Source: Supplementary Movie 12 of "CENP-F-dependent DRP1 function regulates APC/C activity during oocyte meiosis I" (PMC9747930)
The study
The authors remove or overexpress DRP1, known mainly for its part in mitochondrial fission, in mouse oocytes and test whether it has a role in the passage from metaphase to anaphase of meiosis I.

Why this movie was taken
It is the DRP1-depleted condition of a nocodazole experiment; a separate movie shows the control (TRIM21 + IgG). The oocyte was injected with TRIM21 and anti-DRP1 antibody (Trim-Away, which degrades the target protein) and with mCherry-securin mRNA, held in milrinone for 2 h, then released into medium with nocodazole, a microtubule-depolymerising drug used to activate the spindle assembly checkpoint. Red is mCherry-securin; its brightness over the whole oocyte is taken as the securin level. Single panel, one oocyte, live confocal imaging with a 40x objective. The printed clock is h:m, from 00:00 to 12:00; the paper gives times after nuclear envelope breakdown. No scale bar in the frames.

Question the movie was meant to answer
How does the securin level change over time in an oocyte lacking DRP1 while nocodazole is present?

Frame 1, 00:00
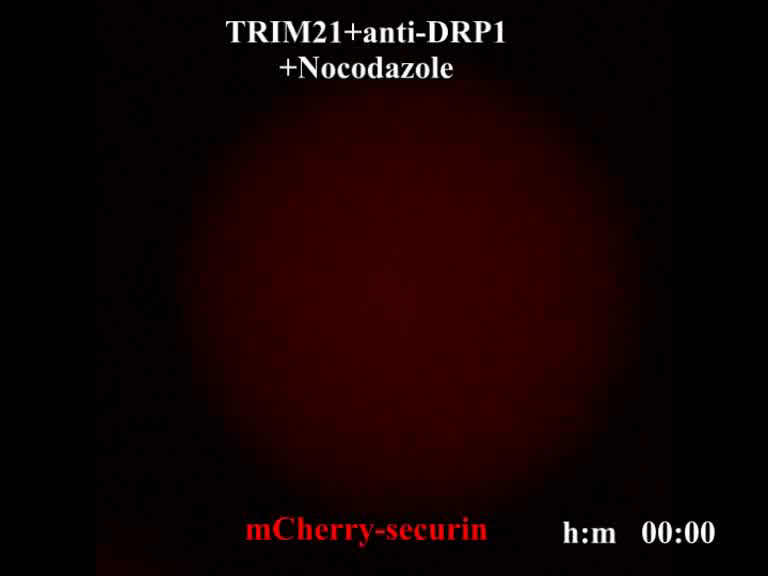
This mouse oocyte is starting meiosis I with only a small pool of mCherry-securin, seen as a faint, diffuse signal through the cytoplasm. Securin binds and inhibits separase, the protease that cuts cohesin so homologous chromosomes can part. Normally, as kinetochores attach to spindle microtubules and the checkpoint weakens, APC/C-Cdc20 ubiquitinates securin and cyclin B1, and the proteasome destroys them, allowing anaphase and polar body extrusion. In mouse oocytes this destruction already begins in late prometaphase, while the checkpoint is still partly on, and takes surplus securin not bound to separase first (PMC8280194). Nocodazole should remove the microtubules, leaving kinetochores unattached and producing the Mad2- and BubR1-containing complex that restrains APC/C.

The reporter comes from injected mRNA, so its level reflects translation minus destruction: a rise means synthesis is ahead, a sustained fall suggests APC/C activity despite the drug. The test is whether an oocyte in which TRIM21 and antibody target DRP1 for degradation can still hold securin stable. DRP1 loss, microtubules and chromosomes are not visible here.

The low level probably reflects the short time for translation since injection, perhaps with some early turnover by APC/C-Cdh1. No distinct nuclear outline stands out, which fits a nuclear envelope already broken down, though so dim a signal could hide one; the slightly brighter patch near the centre is too weak to interpret. The oocyte appears as a single rounded cell, with no polar body evident.

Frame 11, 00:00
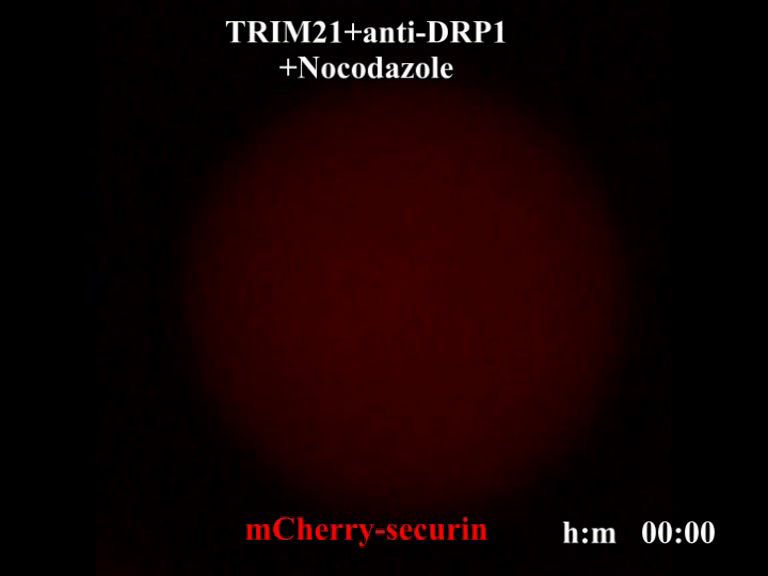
The oocyte has not measurably changed its securin level: the clock still reads 00:00, so this is the same biological moment, and the mCherry-securin signal remains low and spread through the whole cell. The slight sharpening of the oocyte's outline and texture is video compression settling rather than new protein, so it says nothing yet about the balance between translation and APC/C-driven destruction.

The clearer view does support one earlier point. The faint central patch does not hold up as a distinct structure, and no nucleus-sized region of excluded or concentrated securin appears, which is consistent with securin mixing freely through the cytoplasm after nuclear envelope breakdown, though the signal is too dim to prove it. This level serves as the baseline against which any later accumulation or loss should be judged.

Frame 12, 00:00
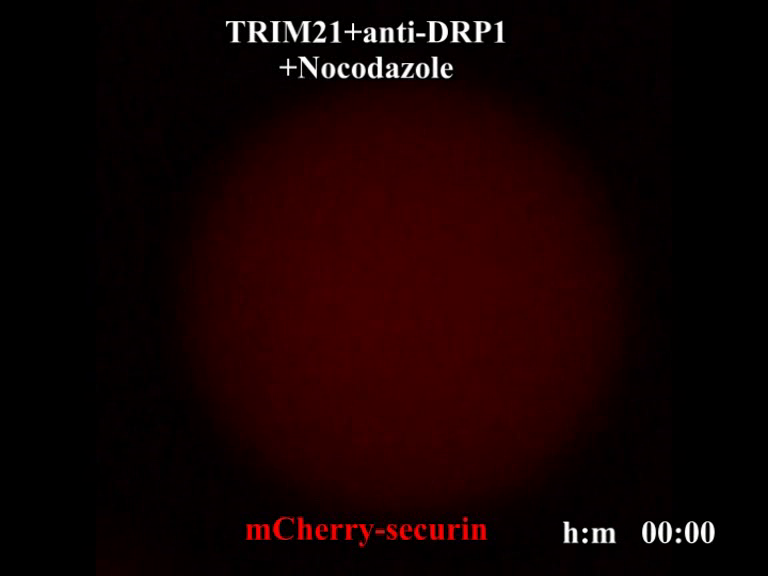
The oocyte is already gaining securin while the clock still reads 00:00: mCherry-securin brightens by about 8% through the whole interior. The cell shifts slightly at the same moment, so this is a new exposure taken later within the half-hour reading, and the gain is real signal, not compression. Translation of the injected mRNA, with maturation of mCherry made earlier, is therefore slightly ahead of destruction.

The faint texture across the cell centre has rearranged without leaving any fixed structure, and securin shows no detectable enrichment at a nucleus or spindle region. In untreated mouse oocytes, securin does concentrate on the meiosis I spindle once it forms (PMC8358270). Its absence here is expected so early, and also with microtubules depolymerised, although so dim a signal could miss mild enrichment. Whether the checkpoint is restraining APC/C without DRP1 cannot be judged yet.

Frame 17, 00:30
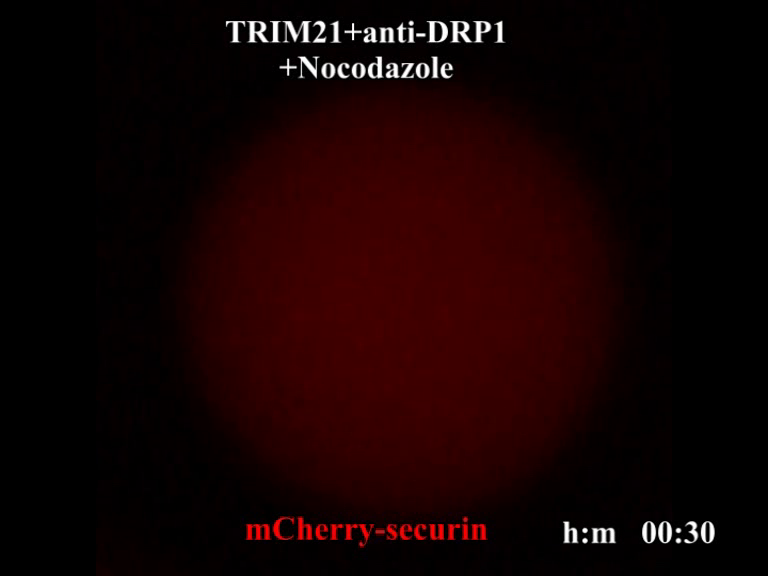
By half an hour on the clock, the oocyte has slightly enlarged its mCherry-securin pool. The signal is still low and spread through the cytoplasm, but it is roughly a tenth brighter than at the start, with only a small part of that gain since the last view. Translation from the injected mRNA is therefore running a little ahead of destruction. Newly made mCherry must also mature before it fluoresces, probably over tens of minutes, so part of this rise may report protein made before the recording.

This early gain does not yet show that the checkpoint works without DRP1. In untreated mouse oocytes, substantial securin loss begins only about six hours after nuclear envelope breakdown (PMC8280194), so accumulation is expected now whether or not nocodazole's unattached kinetochores are generating a strong inhibitory signal. The oocyte also remains a single rounded cell with no protrusion. The slight displacement of its edge looks like drift of the whole cell rather than cortical activity.

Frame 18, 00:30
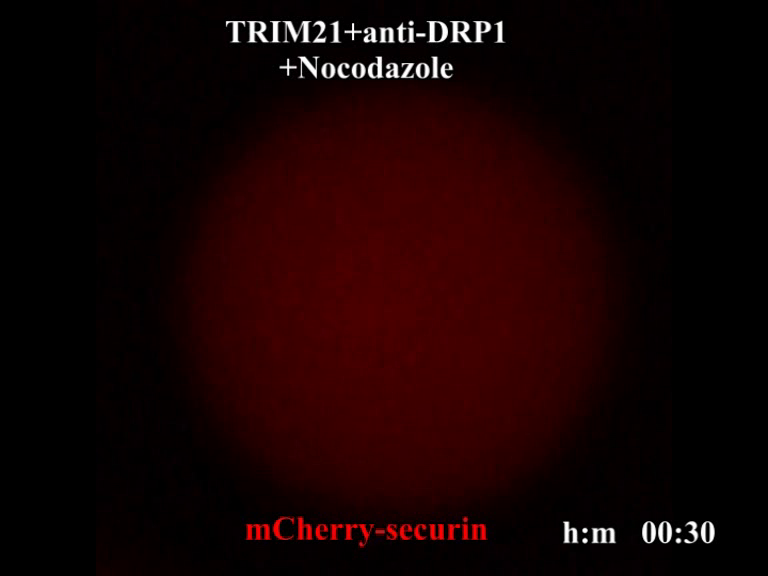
The oocyte keeps adding securin: mCherry-securin rises by nearly a tenth across the interior in a new exposure within the 00:30 reading. The gain is cell-wide and comes with a small shift of the whole cell, so it is a real step in signal and continues the slow rise. Translation, with maturation of earlier mCherry, still outpaces destruction, so APC/C is causing no net loss.

Securin still shows no nucleus-sized region of enrichment or exclusion, and the oocyte keeps its rounded outline with no protrusion. The reporter can therefore still be read as one well-mixed pool, so whole-cell brightness is a fair measure of it. Whether unattached kinetochores can protect that pool from APC/C without DRP1 remains open until later time points, because accumulation is normal this early.

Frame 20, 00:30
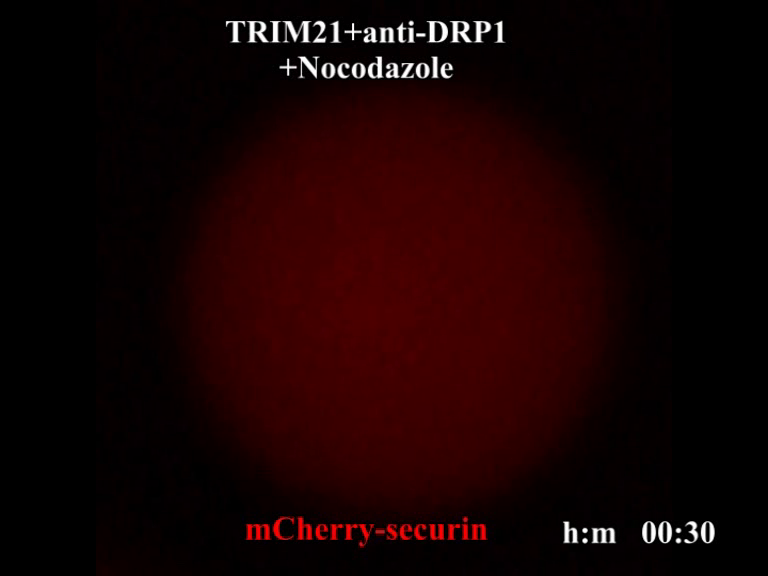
The oocyte holds its securin pool unchanged. The clock still reads 00:30, and mCherry-securin remains low and spread through the cytoplasm, so this view adds no information about the balance between translation and APC/C-driven destruction. The small differences near the cell's edge are no larger than flicker and show no cortical protrusion.

Securin does appear to fade gradually from the cell centre toward the cortex, which probably reflects less cytoplasm in the light path near the rim of a sphere, rather than depletion there. That tempers the earlier note: an even signal is compatible with a well-mixed pool, but this dim, blurred view cannot exclude mild local differences. Whole-cell brightness remains the safer measure, and whether the checkpoint can protect securin without DRP1 is still untested.

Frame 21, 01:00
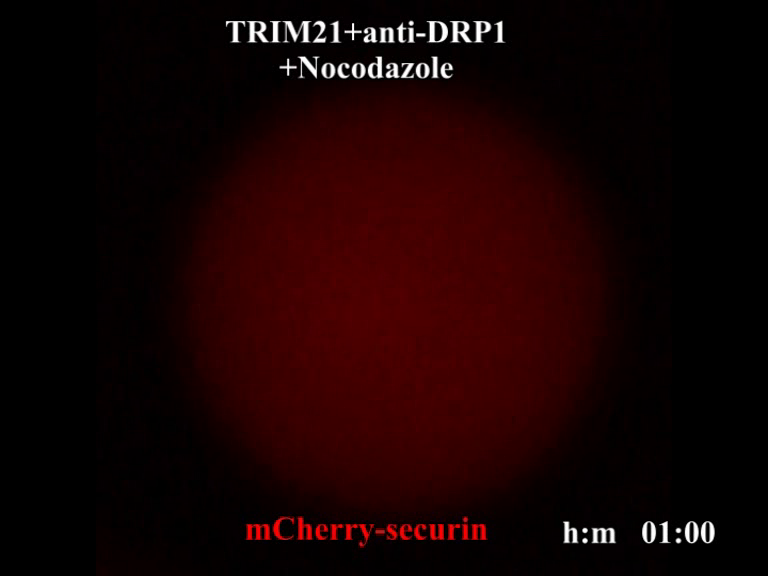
The oocyte reaches one hour still building its mCherry-securin pool. The interior is about 6% brighter than in the last view and more than a quarter brighter than at the start, and every new exposure so far has gone in the same direction. The faint outer rim has drawn in by about 1%, which could come from a slight focus shift and does not show securin being depleted at the cortex.

Synthesis is therefore steadily ahead of destruction, with mCherry maturation contributing an unknown share. Some securin may already be turning over, since only the net balance is visible. There is no sign of an early burst of APC/C activity, but an untreated oocyte would not normally have begun its main securin loss by now either. Accumulation at one hour is thus weak evidence for a working checkpoint without DRP1.

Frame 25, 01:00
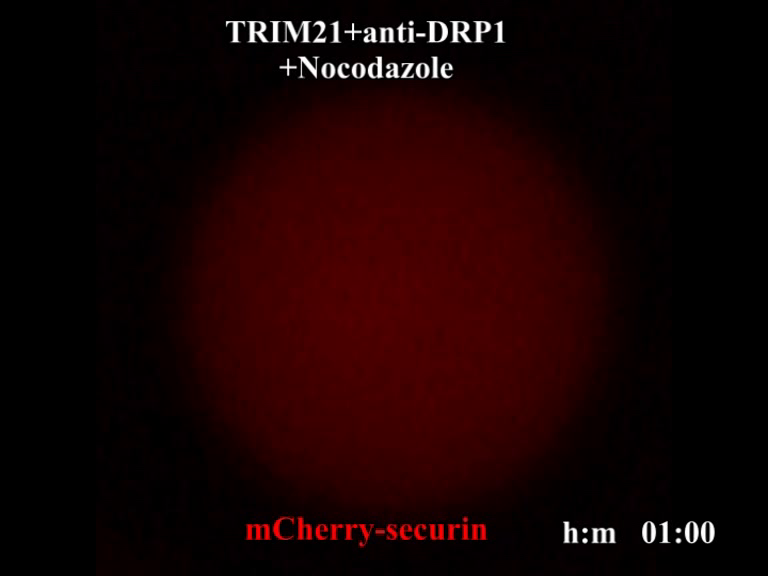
The oocyte shows no change in its securin pool: the clock still reads 01:00, and mCherry-securin stays at the level reached on arriving there, so nothing new is learned about translation against APC/C-driven destruction. The interior's slight patchiness shifts without leaving a fixed structure, giving no sign of securin gathering around chromosomes or being excluded from a nucleus-sized region.

The oocyte's margin also stays where it was on reaching one hour, so the slight drawing-in seen then has persisted. It is too small to separate a change in the cell from a shift in focal plane. The oocyte remains round with no protrusion. Whether unattached kinetochores can restrain APC/C without DRP1 can only be judged once the clock reaches the hours when securin loss would normally begin.

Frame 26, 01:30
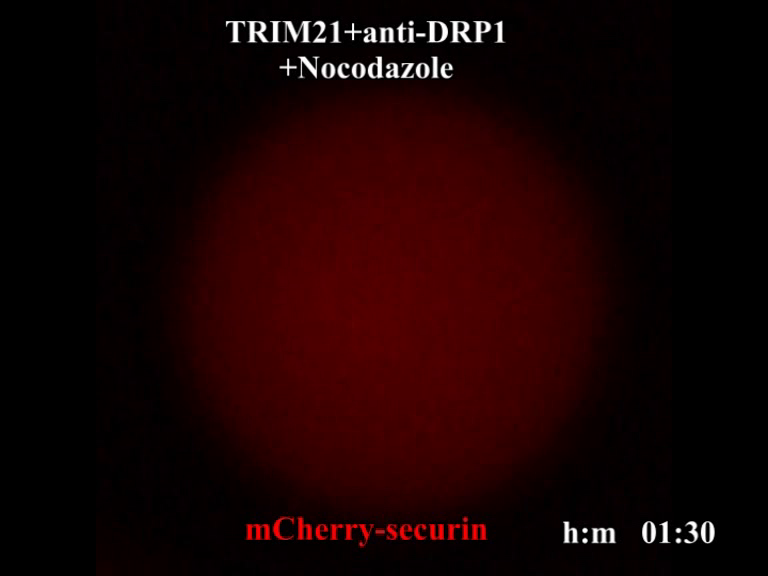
By one and a half hours, the oocyte is plainly still gaining securin. mCherry-securin steps up by a further 6–7% through the interior and is now almost 40% brighter than at the start. The repeated gains in one direction make slow, steady accumulation the clear reading.

Translation of the injected mRNA, together with maturation of mCherry made earlier, is outpacing destruction, so APC/C is probably removing little securin. That does not credit the checkpoint, because oocytes without nocodazole also typically accumulate securin early in meiosis I, before APC/C-Cdc20 becomes strongly active. The brightening has no sharp border and is strongest where the cell is thickest, so it does not indicate securin gathering on chromosomes. The oocyte remains round, with no protrusion.

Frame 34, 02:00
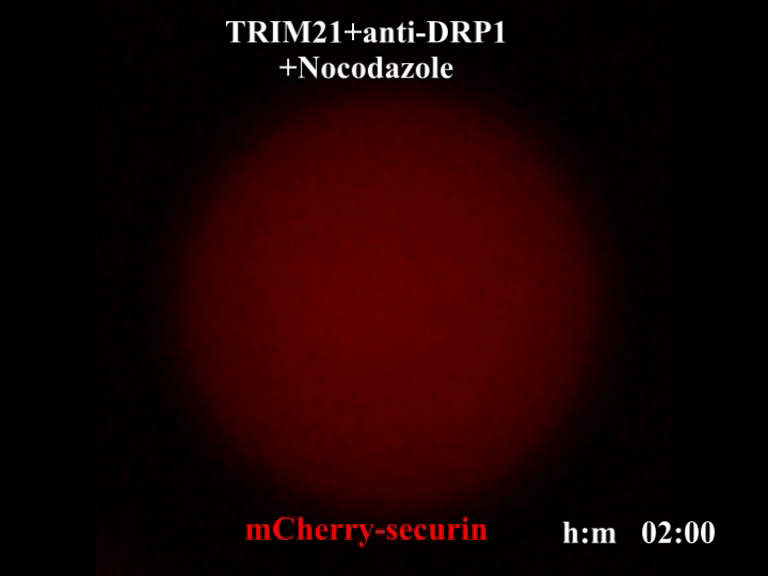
The oocyte continues to accumulate securin. By two hours, mCherry-securin is about 14% brighter across the broad cell interior than at 01:30, and nearly 60% brighter than at the start. The gain builds gradually in the same direction at each new exposure instead of coming and going.

Translation of the injected mRNA, plus maturation of mCherry made earlier, is therefore outpacing destruction, so any APC/C activity is too weak to cause a net loss. It does not reveal what holds APC/C back: in mouse oocytes securin normally builds up at this stage even without nocodazole. The real test of the checkpoint without DRP1 is whether this pool persists over the coming hours. The brightening has no local focus and the oocyte shows no protrusion, consistent with a soluble pool filling the cytoplasm.

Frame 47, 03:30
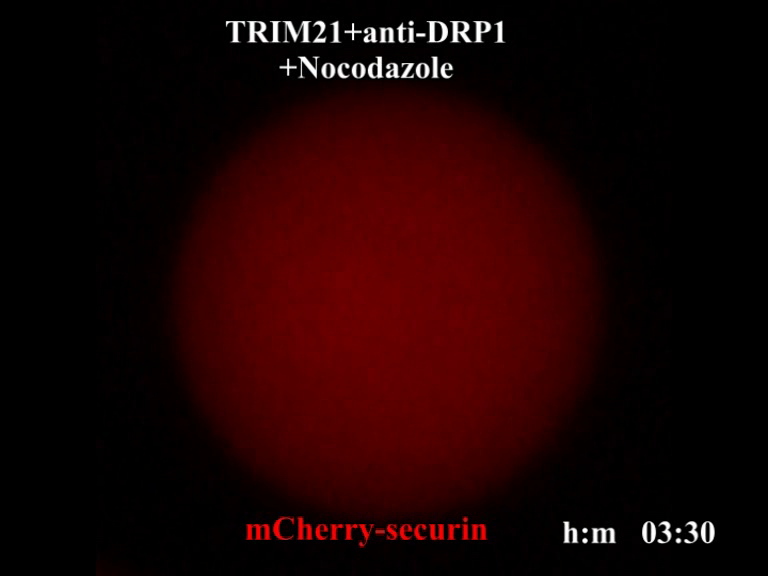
The oocyte keeps building its securin pool. Between 02:00 and 03:30, mCherry-securin brightens slowly through the whole interior, with no dip, which strengthens the case for real accumulation. The rim also becomes better defined from about 03:00, so a slight focus shift may add to the apparent gain, but the centre goes on brightening modestly at 03:30.

Synthesis and mCherry maturation therefore still outpace any destruction. Because DRP1 shapes mitochondria, its loss could in principle have starved the cell of ATP. Continued accumulation argues against a gross failure of protein synthesis, though it says nothing finer about mitochondrial function.

APC/C is causing no net securin loss, but this is still around or before the time when unperturbed mouse oocytes usually begin their main wave of destruction. The pool could be protected by the checkpoint or simply not yet challenged. The signal stays diffuse and the oocyte round, with no polar body visible.

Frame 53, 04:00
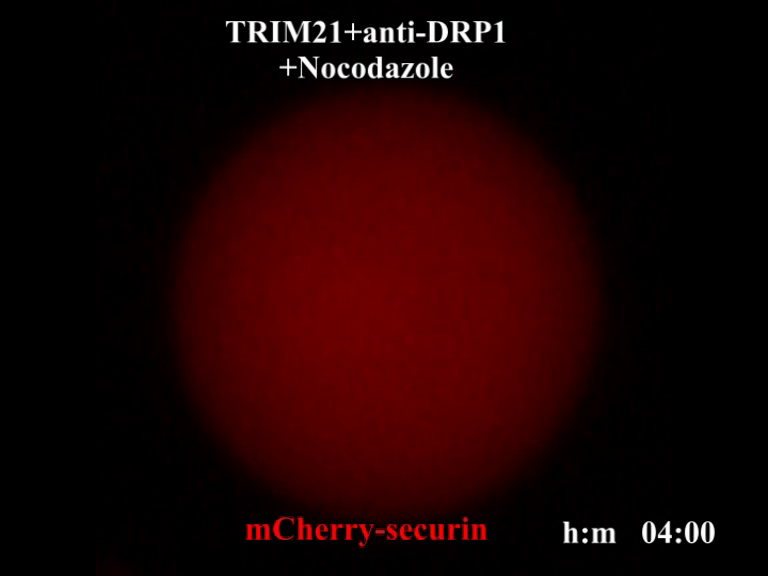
The oocyte adds only a little securin between 03:30 and 04:00. mCherry-securin rises by about 3% through the interior, a smaller step than most earlier half-hours but still upward, so accumulation has slowed without stopping.

A slower half hour has several possible causes. The injected mRNA may be translated less efficiently, the gain may simply vary from exposure to exposure, or APC/C may have begun removing some of the securin as it is made. The last would be an early hint of a leaky checkpoint without DRP1, but nothing here favours it, since net gain alone cannot separate slower synthesis from faster turnover. A sustained decline would be needed to show that destruction is winning. Securin remains diffuse and the oocyte round, with no polar body visible.

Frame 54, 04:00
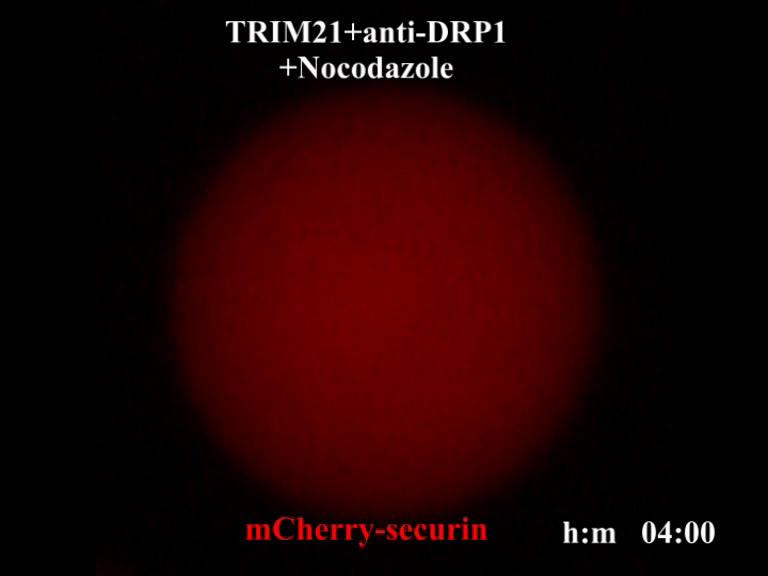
The oocyte gains securin again within the 04:00 reading. mCherry-securin is about 4% brighter across the interior in a new exposure, so the slower step just before was not a plateau, and slow accumulation continues.

Synthesis and mCherry maturation therefore still outpace removal, and there is no sign that APC/C is escaping the checkpoint without DRP1, though the pool may simply not have been challenged yet. The brightening is broad and has no fixed focus, consistent with soluble securin throughout the cytoplasm, and the oocyte remains round with no polar body visible.

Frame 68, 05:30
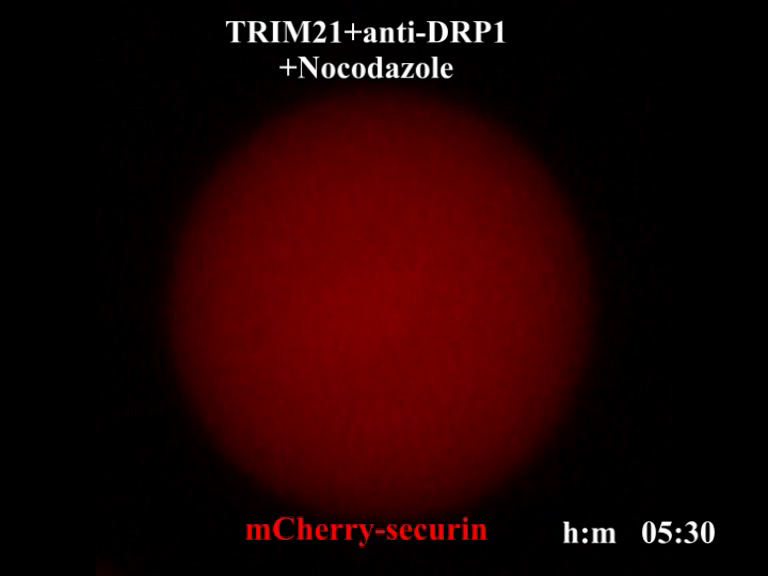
The oocyte is still adding to its securin pool, but more slowly. From 04:00 to 05:30, mCherry-securin brightens by about 10% across the interior, with most of the gain by 05:00 and only a few per cent after that. The pool is now about twice as bright as at the start and is approaching a maximum.

Translation and mCherry maturation still appear to outpace removal, so APC/C activity remains too low for net securin loss. This carries a little more weight than before: if the clock runs from nuclear envelope breakdown, unperturbed mouse oocytes are near the time, about six hours, when APC/C-Cdc20 begins its main wave (PMC8280194). Continued accumulation is what a checkpoint held on by unattached kinetochores would give without DRP1, but onset varies between oocytes, so a later fall is not excluded. The slowing could reflect fading synthesis or the first extra turnover. Securin stays diffuse and the oocyte round, with no polar body visible.

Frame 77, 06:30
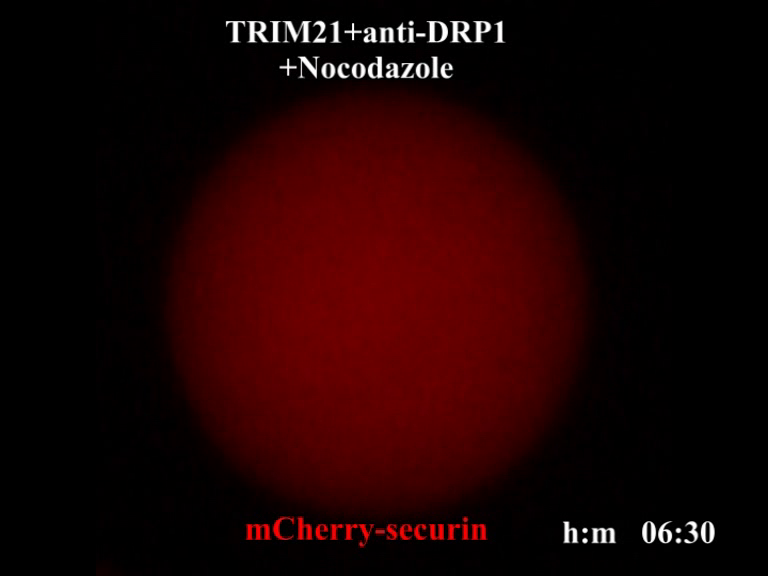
The oocyte has turned from gaining to losing securin. mCherry-securin peaks as the clock reaches 06:00, then dims through the whole interior in three successive exposures, and by 06:30 it is about 11% below its maximum. Each step is clear and all go the same way, so this is a true turning point.

Destruction has overtaken synthesis, probably because APC/C-Cdc20 is becoming active and sending securin to the proteasome. This is around when unperturbed oocytes start their main wave, but nocodazole should delay it: in another study, securin in nocodazole-arrested mouse oocytes fell gradually and only from about 13 hours after nuclear envelope breakdown (PMC8280194). So early a fall weakens the suggestion at 05:30 that the checkpoint was holding without DRP1. Declining translation with basal turnover could also dim the cell; the edge stays equally sharp, so a focus shift is less likely, and bleaching alone fits the sudden reversal poorly. The loss is cell-wide, as expected for a soluble pool, and the oocyte remains round with no polar body visible.

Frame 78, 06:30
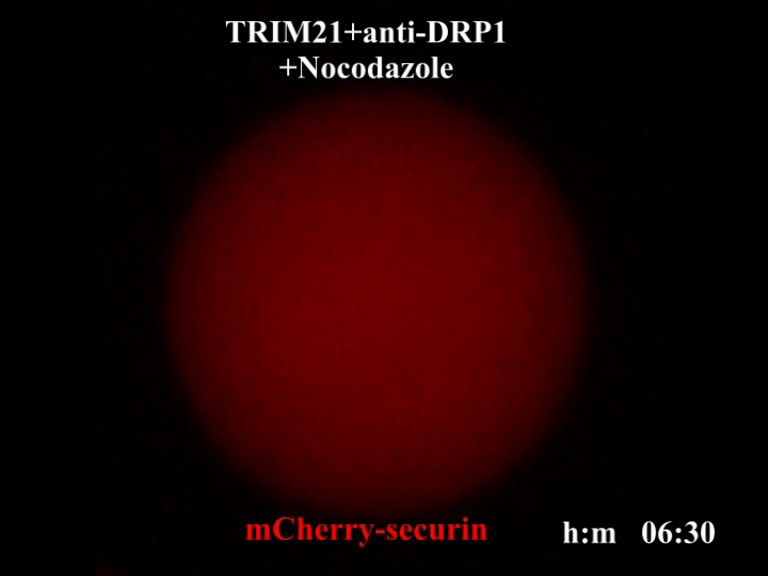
The oocyte's securin pool is unchanged from the last view. The clock still reads 06:30, and mCherry-securin stays at the same level through the interior, with only shifting fine texture and slight dimming toward one side of the rim, no larger than flicker. The lower level reached at 06:30 has not rebounded, but this is the same biological moment, so it adds no independent evidence that destruction has overtaken synthesis.

The case for APC/C-Cdc20 escaping the checkpoint without DRP1 therefore stands where it was: it rests on the stepwise fall since about 06:00. A continued fall would strengthen it, whereas a return to slow accumulation would point to imaging variation. Securin remains diffuse with no local depletion, and the oocyte is still round with no polar body visible.

